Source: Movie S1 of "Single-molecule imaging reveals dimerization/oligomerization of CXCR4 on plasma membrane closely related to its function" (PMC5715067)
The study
The authors use single-molecule imaging in living cultured human T-REx-293 (HEK293-derived) cells to ask how the grouping of the G-protein coupled receptor CXCR4 into monomers, dimers or oligomers relates to G protein coupling and internalization, using the inhibitors pertussis toxin (PTX) and chlorpromazine.

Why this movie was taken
It is an example of the raw data used to count receptors per spot. Cells stably carry tetracycline-inducible CXCR4-EGFP, excited at 488 nm and viewed by TIRF microscopy, which lights only the surface next to the coverslip. Single grey-scale panel; bright spots are EGFP signal. Circles mark spots chosen for intensity analysis over time. The paper cites it with PTX-treated cells, but the exact treatment and induction time of this cell are not stated. Movies were acquired at 10 frames per second under continued excitation; no clock is printed. Scale bar 2 µm.

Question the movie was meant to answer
How does the fluorescence of each circled spot change over time, and what might that say about the number of EGFP-tagged receptors in it?

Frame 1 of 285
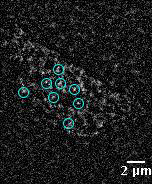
The cell is holding CXCR4-EGFP in its basal plasma membrane, the thin layer against the coverslip that TIRF lights, as faint, diffraction-limited spots scattered over an irregular adherent footprint, with little signal beyond it. CXCR4 is a seven-helix receptor for the chemokine CXCL12. It signals mainly through Gi, which pertussis toxin uncouples from the receptor, and agonist-driven internalization typically runs through clathrin-coated pits, which chlorpromazine disrupts. Receptors can move laterally as monomers, dimers or larger groups, and the study asks how that grouping relates to G protein coupling and uptake.

Each EGFP reports one tagged receptor, but a spot is blurred to a few hundred nanometres, far wider than a receptor, so one spot could be a monomer, a true complex or unrelated neighbours. Continued excitation should resolve this: each fluorophore bleaches irreversibly in one step, so the number of downward steps estimates the tagged receptors present, as a minimum if some EGFP is dark or already bleached.

At this starting point all eight circled spots hold signal above the local background. Some look compact, others broader or uneven, perhaps from several receptors, motion or noise. Brightness in one noisy frame cannot give their number, and the cell's PTX status is unstated.

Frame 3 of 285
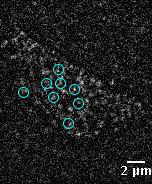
Over about 0.2 s the receptors hold their places in the basal membrane, and most circled spots only flicker. The sharpest change is in the compact spot nearest the cell's right side among the circled ones. It drops within one 0.1 s frame and then recovers much of its signal a frame later, so this is not a bleaching step. EGFP blinking into a dark state or shot noise could each do this. Departure is unlikely: mobile CXCR4 in T cells moves at about 0.017 µm²/s [PMC9315926] and a dopamine receptor at about 0.08 µm²/s [PMC5018964], so a receptor would travel only about 0.1–0.2 µm per frame, well inside the roughly 0.6 µm circle radius.

The uncircled spots sparkle from frame to frame, but their pattern hardly decays, so most of that change is photon noise and blinking rather than movement. Loss through endocytosis probably plays no part here, since a clathrin-coated pit typically takes tens of seconds to mature. A step needs a drop that lasts.

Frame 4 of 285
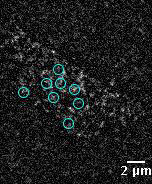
The receptors keep the same footprint in the basal membrane over this 0.1 s, and most circled spots still only flicker. The right-hand spot dims again but its centre remains brighter than its surround over the frames since its first drop. At least one EGFP there is probably still emitting, and the first frame may simply have caught it unusually bright. A bleached last emitter would leave nothing at that point, so the case for bleaching does not gain here.

The topmost and lowest circled spots also dim, the topmost by about half, but a single frame cannot separate this from noise or blinking. Their neighbour just above the right-hand spot stays bright, so these dips are not a uniform fall in illumination. Uptake would probably be slower than any of these changes.

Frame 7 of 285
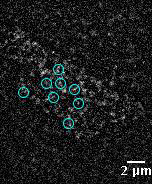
The circled receptors lose no signal for good over this 0.3 s. The right-hand spot flickers strongly, with weak frames and then a brighter compact signal, but over these frames together its centre stays above its surround at the same place. That fits an EGFP that never stopped emitting for long, seen through heavy photon noise and perhaps brief blinking; nothing here requires a new receptor to have moved in.

The topmost spot, dim a moment ago, is bright again within 0.1 s, and the lowest partly recovers, so neither dip counts as a step. The left spot of the upper pair is somewhat weaker, which is too brief to interpret. Uncircled receptor signal keeps to the same sites within the basal footprint, so receptors there are moving little. At this noise level, a receptor count needs intensity plateaus lasting many frames.

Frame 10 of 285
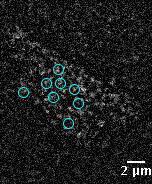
The circled CXCR4 spots show no lasting loss over this 0.3 s. The right-hand spot reads low in single frames, but its centre keeps a compact excess over its surround at an unchanged position, as it has since its first dip. One EGFP flickering near the noise limit is enough to explain it, and bleaching is not indicated.

The lowest spot weakens over two or three frames to near background. A single EGFP bleaching would be abrupt, but noise can smear a step, and a blink or a receptor drifting out would also fit. It has to stay low to count.

The upper pair's left spot brightens again, so its fade was flicker. The topmost spot stays bright, and the spot above the right-hand one persists, which argues against a general loss of illumination. Uncircled receptor signal keeps twinkling at largely the same sites within the same footprint.

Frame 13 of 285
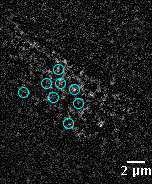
The lowest circled CXCR4 spot regains signal over this 0.3 s, so its earlier fade was not the permanent bleaching of its last EGFP. Signal is back in the first new frame and compact and bright by the latest, off-centre in the circle. An EGFP leaving a dark state would do this, though noise can exaggerate any one frame.

The right-hand spot has one weak frame and then two brighter ones at the same point, so it is still emitting rather than bleached. Its neighbour just above stays bright, so at least one EGFP still emits there; the other circled spots only flicker.

Outside the circles, one receptor spot near the cell's lower right stays in nearly the same place and brightens by about half. More EGFPs emitting at that site, or receptors joining it, would both explain this. It may be slow or confined, perhaps in a cluster or coated pit, but 0.3 s is too short to decide.

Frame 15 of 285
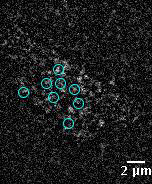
The circled CXCR4 spots still give no lasting bleaching step over this 0.2 s. The lowest spot holds its recovered signal for a frame, then falls to a weaker level that is still above background. Losing one of two or more EGFPs would look like this, but blinking or noise would too, and one low frame cannot show it. The spot just above the right-hand one dims slightly and stays bright. The topmost spot dips and brightens again, which is flicker.

In the right-hand circle the compact signal persists at the same point, so complete bleaching there is not supported.

The uncircled spot near the cell's lower right has now stayed within about 0.1–0.2 µm for roughly 0.5 s. At the 0.017 µm²/s measured for mobile CXCR4 in T cells [PMC9315926], free diffusion would carry a receptor only about 0.2 µm in that time, so its stillness does not yet require confinement.

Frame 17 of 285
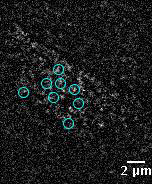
The right-hand circled spot keeps emitting over this 0.2 s, brightening for one frame and then returning to about its usual weak level. Its compact signal has recurred at one point since the start, which suits one receptor, or a few, held nearly still while EGFP emission flickers. A passing receptor would not keep coming back to the same point, so that reading is now less attractive.

The spot just above it stays bright, so its slight dip does not suggest the loss of one of several EGFPs. The topmost spot brightens, then dims a little. The lowest stays at its weaker level, above background, for three frames now, which makes the loss of one of its EGFPs somewhat more plausible.

The uncircled spot near the cell's lower right has now kept its place for about 0.7 s while staying well above background, which fits slow receptors but is still short of what would prove confinement.

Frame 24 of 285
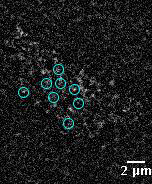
The right member of the upper pair probably loses one of its EGFPs early in this 0.7 s, the first circled drop here that holds. Its signal falls by about a third within roughly 0.2 s and stays at the lower level to the latest frame, in the same place. Bleaching is the simplest cause, though a long dark state or the departure of one receptor remains possible with only 0.5 s of plateau. Its left neighbour is also somewhat weaker than at the start.

The right-hand circle keeps weak compact signal throughout, so its emitter is not bleached. Just above it, the brightest circled spot persists. The topmost stays bright, while the lowest fluctuates around its weaker level with one brighter frame.

Outside the circles, the spots between the right-hand and lowest circles and near the cell's lower right emit in nearly every frame at fixed positions. Their stillness suggests slow or confined receptors, or receptors exchanging at fixed sites.

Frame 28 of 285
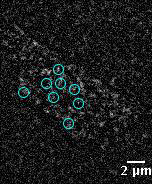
The spot just above the right-hand circle begins to lose emission over this 0.4 s. It is brighter than almost any other circled spot until now, then runs lower in each of these frames and is weakest in the latest. Bleaching of one of several EGFPs would start like this, but four frames do not make a plateau. The topmost flickers slightly below its earlier level.

The far-left spot only flickers around a slightly lower level. In the right-hand circle, weak compact signal is still present at the same point and is clearest in the latest frame, so its EGFP remains active. The right member of the upper pair stays at its lower level, which strengthens the case that one of its emitters is gone.

Outside the circles, the spot near the cell's lower right is present in all these frames around one site, supporting slow or confined receptors. Signal left of the topmost circle also persists and is bright, perhaps from a receptor-rich patch, though unrelated receptors exchanging there would look similar.

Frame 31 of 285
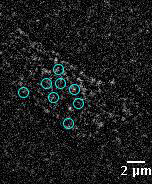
The spot just above the right-hand circle stays dimmer over this 0.3 s, about a fifth below its starting level for most of a second now. Coloured overlay residue lies on it, but that residue is constant, so the fall in brightness reports its EGFP. Loss of one of several emitters is likely, with a dark state or departure still possible.

The right-hand circle keeps its weak compact signal in all three frames. The far-left spot dips and partly recovers a little below its starting level, and the topmost is also slightly lower. These small declines together suit early bleaching.

Outside the circles, receptor signal near the cell's lower right has now stayed at one site for about 3 s. Free diffusion at 0.017 µm²/s, the value for mobile CXCR4 in T cells [PMC9315926], would carry a receptor roughly 0.45 µm, so confinement, or repeated exchange at a favoured site, becomes more plausible. Between the right-hand and lowest circles, signal returns in the latest frame towards its initial brightness after a dim half second, as blinking EGFPs would produce.

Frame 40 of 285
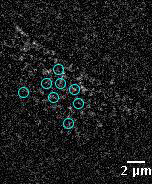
The CXCR4-EGFP population has been losing emitters since the first frames, and the footprint's signal above background is now about a fifth lower than at the start. Background outside the cell changes far less, so bleaching under continued excitation is likelier than falling illumination. The right side and centre decline most, while the elongated upper-left margin holds up and its tip brightens, perhaps because it receives unbleached receptors or lies closer to the coverslip.

The circles share in this. The spot just above the right-hand one falls further, and the topmost ends this 0.9 s about a third below its starting level after several uneven frames, without a single sharp drop. The far-left spot is weaker but still emitting, and the right-hand spot holds its weak compact signal.

The uncircled receptors between the right-hand and lowest circles emit strongly at one site for about 0.6 s, then fade over the last few frames. Bleaching, a dark state or departure all fit. The lower-right site has kept its place for about 4 s, extending the support for confinement or exchange at a fixed site.

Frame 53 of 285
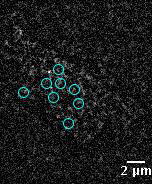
EGFP bleaching continues across the basal membrane over this 1.3 s, with the footprint's signal now about a quarter below its starting level. Three circled spots add drops that hold to the latest frame: the lowest falls to near background, the left member of the upper pair weakens, and the spot above the right-hand one loses more of its signal. Each is more plausibly the loss of an EGFP than flicker, though the plateaus are under a second and departure is possible.

Other circles keep emitting. The spot below the upper pair brightens, so an EGFP there probably left a dark state or a receptor joined it. The right-hand spot stays at its steady weak level and the far-left at a middle one.

Left of the topmost circle, bright signal stays at one place through the interval and is compact at the end, which suits receptors held at a favoured site; brightness alone cannot show that they form a complex. Emission also continues, weaker, between the right-hand and lowest circles, so only part of that signal was lost. The lower-right site still emits after about 5 s.

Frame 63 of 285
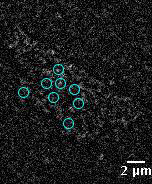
The far-left circled spot drops abruptly near the end of this 1.0 s. It emits at a steady middle level until the last two frames, then falls by almost half within 0.1 s. That is how an EGFP bleaching would look, but two low frames could still be a dark state.

The spot below the upper pair keeps emitting with one brief dip, the right-hand spot holds its weak compact level, and the lowest remains near background, which strengthens the case for bleaching there.

Left of the topmost circle, receptors keep emitting at one place, varying in brightness without being lost. Above the topmost circle, a small spot brightens over the last few frames. Signal has been present there, fixed within about 0.1 µm, since the start. Free diffusion at 0.017 µm²/s would carry a receptor about 0.65 µm in these 6 s, so this receptor, or group, is probably confined unless receptors are exchanging at that site. The tip of the upper-left margin dims somewhat, so its earlier brightening was temporary.

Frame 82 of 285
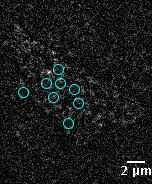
Circled receptors keep losing emission in discrete-looking drops over this 1.9 s. The far-left spot stays near background throughout, so its abrupt loss just before now has a low phase of about 2 s, and bleaching of an EGFP is the likeliest cause. The topmost spot weakens again near the middle of the interval, its second lasting fall. The spot below the upper pair, emitting since the start, declines and drops to a low level in the last three frames, too recently to count.

The right-hand spot is the contrast: its weak compact signal keeps the same level and place, as one stationary emitter would.

Outside the circles, receptors left of the topmost circle stay at one site and reach their brightest at the end, and the lower-right site, just right of the lowest circle, emits continuously in its place after 8 s, when free diffusion at 0.017 µm²/s would have carried a receptor about 0.75 µm. Confinement, or exchange at a fixed site, fits both. The footprint keeps about two-thirds of its first signal, so bleaching has not emptied it.

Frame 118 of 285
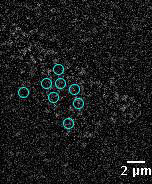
Several receptor sites lose their emission over this 3.6 s, as cumulative EGFP bleaching would predict. In the circles, the far-left spot regains part of its signal for about a second, then drops to background near 10 s; the spot below the upper pair and the topmost settle near background at about the same time. Each low phase has lasted nearly 2 s. The right-hand spot still emits at its original level.

Left of the topmost circle, the bright site held for about 2 s more and then lost most of its signal within a few frames. That loss is about twice the size of a typical drop in the circles, so two or more EGFPs may have gone together; a group leaving, or being taken up, would do this more readily than coincident bleaching, but one brighter emitter is also possible. The lower-right site loses part of its signal at about 9 s.

The small site above the topmost circle is brightest for the first second and then weaker, yet clearly above its surround and still within about 0.1 µm of its starting place. Free diffusion at 0.017 µm²/s would carry a receptor about 0.9 µm in these 12 s, so confinement or local exchange is well supported there.

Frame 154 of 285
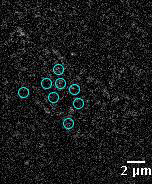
The right-hand circled spot gives the clearest bleaching step so far. Its compact EGFP signal, held at one level and place for almost 13 s, falls to background about 1 s into this interval and stays there for the remaining 2.6 s. A single drop from a stationary spot is what one emitting EGFP would give; it suits a monomer, or a larger group with only one fluorescent member, and a receptor leaving would look similar.

The far-left spot and the one below the upper pair stay near background, so their losses now look lasting. The right member of the upper pair brightens again for the last 1.6 s, perhaps a recovered EGFP or an arriving receptor.

Up and right of the topmost circle, a compact spot appears abruptly about 2 s in, within one or two frames, and keeps its place to the latest frame with short dim spells. A receptor entering the lit membrane or slowing there, or an EGFP leaving a dark state, would explain it. The site above the topmost circle still emits, weaker. The footprint's signal is down to about half.

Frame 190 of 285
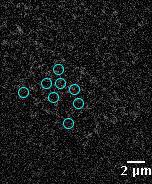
A compact receptor spot up and right of the topmost circle switches off about 0.3 s into this interval, ending roughly 1.8 s of stationary emission. It falls to background within one frame and does not return. One abrupt start and one abrupt end suit a single EGFP-tagged receptor, or one tight group, that bleached or left; a dark state this long is less likely.

Most circled spots have probably lost their emitting EGFPs. The far-left spot, the one below the upper pair and the right-hand one stay near background, the last now for about 6 s without a return, which strengthens bleaching there. The right member of the upper pair loses its brief recovery within the first few frames and ends dim. The topmost only flickers.

Between the right-hand and lowest circles, weak signal continues and brightens for about a second before falling again near 2.9 s. Receptors still give shifting signal on the cell's right side and a small patch at the upper-left margin. The footprint keeps just under half its first signal, so unbleached CXCR4-EGFP remains, perhaps replenished by lateral exchange.

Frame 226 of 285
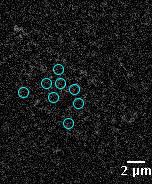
The circled CXCR4-EGFP receptors show no sustained recovery over this 3.6 s, which strengthens the case for cumulative bleaching. The far-left spot and the one below the upper pair have been near background for about 12 s and the right-hand spot for almost 10 s, long for a dark state, though the original receptors could also have diffused away. The right member of the upper pair has settled at a low level.

Outside the circles, one site near the cell's lower right does the opposite. It brightens by about half at the start and stays bright in one place for some 3 s before falling back. Receptors may have gathered or slowed there, or an EGFP may have left a dark state; holding one place that long makes different receptors passing through unlikely. It lies about 0.9 µm from the earlier lower-right site, so it is a separate one.

The site above the topmost circle weakens towards its surround after more than 20 s in one place. The small upper-left patch dims, spreads and is compact again in the latest frame, fitting exchange of unbleached receptors or closer contact with the coverslip.

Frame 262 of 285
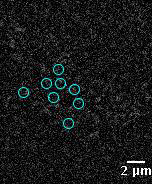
The basal membrane is slowly losing emitting CXCR4-EGFP, with a little over a third of the first signal left and bleaching still outpacing any supply of fresh receptors. The small upper-left patch, compact at the start, spreads early into a weak band toward the topmost circle, dims by about 1.8 s, and afterwards returns only as a fainter smudge at nearly the same place. Unbleached receptors could still reach it by diffusing from membrane beyond the TIRF field, but over this interval such exchange does not hold its brightness. A membrane lifting slightly from the coverslip would also dim it.

The far-left circled spot and the one below the upper pair remain near background, now for about 16 s, and the right-hand one for more than 13 s, making a dark state less likely still. The right member of the upper pair brightens only briefly at about 0.6 s. Diffuse signal persists on the cell's right side at nearly the same level, so some emitters remain, but no new step adds to a receptor count.

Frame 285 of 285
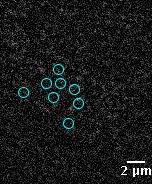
The basal membrane ends the recording with roughly a third of its first CXCR4-EGFP signal, as expected if continued excitation has bleached most of the tagged receptors within reach. What remains is dim and hard to see in single frames, but the footprint still stands above the coverslip and keeps part of its original pattern. On the cell's right side the signal holds its level over these 2.3 s rather than vanishing. Some of this residue may be out-of-focus or cellular fluorescence rather than receptors.

The small upper-left patch recovers briefly and fades again at its usual place. Between the right-hand and lowest circles, weak signal runs higher than before for most of the interval, so unbleached receptors are probably still reaching that site or EGFPs are recovering there.

The far-left circled spot, the one below the upper pair and the right-hand one have stayed near background for 15–19 s, so bleaching remains likelier than a dark state, though departure is possible. The receptors themselves may still be in the membrane, unseen. This movie alone shows no PTX effect.

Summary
CXCR4 is a chemokine receptor in the plasma membrane that signals mainly through Gi. Here each tagged receptor carries one EGFP, and TIRF shows only those in the basal membrane. EGFP bleaches irreversibly in single steps, so the downward steps in a spot can give a minimum receptor count.

At 0 s, receptors form scattered spots across the footprint, and all eight circles hold signal. Single frames flicker strongly, but the pattern of spots barely moves: many sites keep their place for seconds, as slow or confined receptors, or receptors exchanging at fixed sites, would. The footprint's signal falls from the first frames, to about half by 15 s and roughly a third by 28.4 s, while background outside the cell changes little. Circled spots dim in turn over the first 13 s, and most are near background after that. Cumulative bleaching is the likeliest cause, although receptor departure or membrane lifting could contribute. The receptors may still be present, unseen.

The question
The movie answers this partly. Most circled spots fall in one to three lasting drops rather than together. The right-hand spot is the clearest: it flickers around one level from frame 2, at one place, then drops to background near frame 128 and stays there, as one emitting EGFP would. The far-left spot drops at frame 62, partly returns, and is dark from about frame 103. The right member of the upper pair loses about a third near frame 19, and the lowest spot reaches near background by about frame 47. The topmost spot and the one above the right-hand circle lose signal in several stages, so each probably held two or more emitters, but their falls are partly gradual. The first clear drops are similar in size, about 30 grey levels, in several circles, which suits single EGFPs; by that measure the circles held roughly one to three emitters. This is a low-confidence estimate, because neighbours within the blur also bleach, some sites lost nearly twice that at once, and dark EGFP goes uncounted. It cannot separate a complex from unrelated receptors side by side, and one cell of unstated treatment shows no PTX effect.

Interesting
First, the visible receptors are unusually still. The spot pattern keeps about 70% of its strength over 2 s, part of that loss being bleaching, whereas free diffusion at about 0.02 µm²/s would leave about 20%. Mobile CXCR4 in T cells has a median near 0.017 µm²/s, with about 17% of particles immobile [PMC9315926]. Cortical actin, clathrin structures, adhesion to the coverslip or exchange at fixed sites could explain this. My confidence is high that the pattern persists, low about the cause. Tracking with a photostable label, with clathrin imaging and actin disruption, would test it; fixed cells would show the immobile limit.

Second, a spot up and right of the topmost circle switches on near frame 139, stays put for about 1.8 s and switches off in one frame. A single tagged receptor arriving and then bleaching or leaving fits, as does a recovered EGFP. My confidence is moderate that it is one discrete event, low about which. A monomeric membrane EGFP control would show whether its brightness is that of one fluorophore.

Third, the bright site left of the topmost circle holds its place for about 10 s and then loses most of its signal within a few frames, near frame 103. Because the loss is about twice a typical drop, a group may have left or been taken up together, though one brighter emitter could also have bleached. My confidence is low. Two-colour imaging of CXCR4 with clathrin or dynamin, with and without chlorpromazine, would distinguish uptake from bleaching.

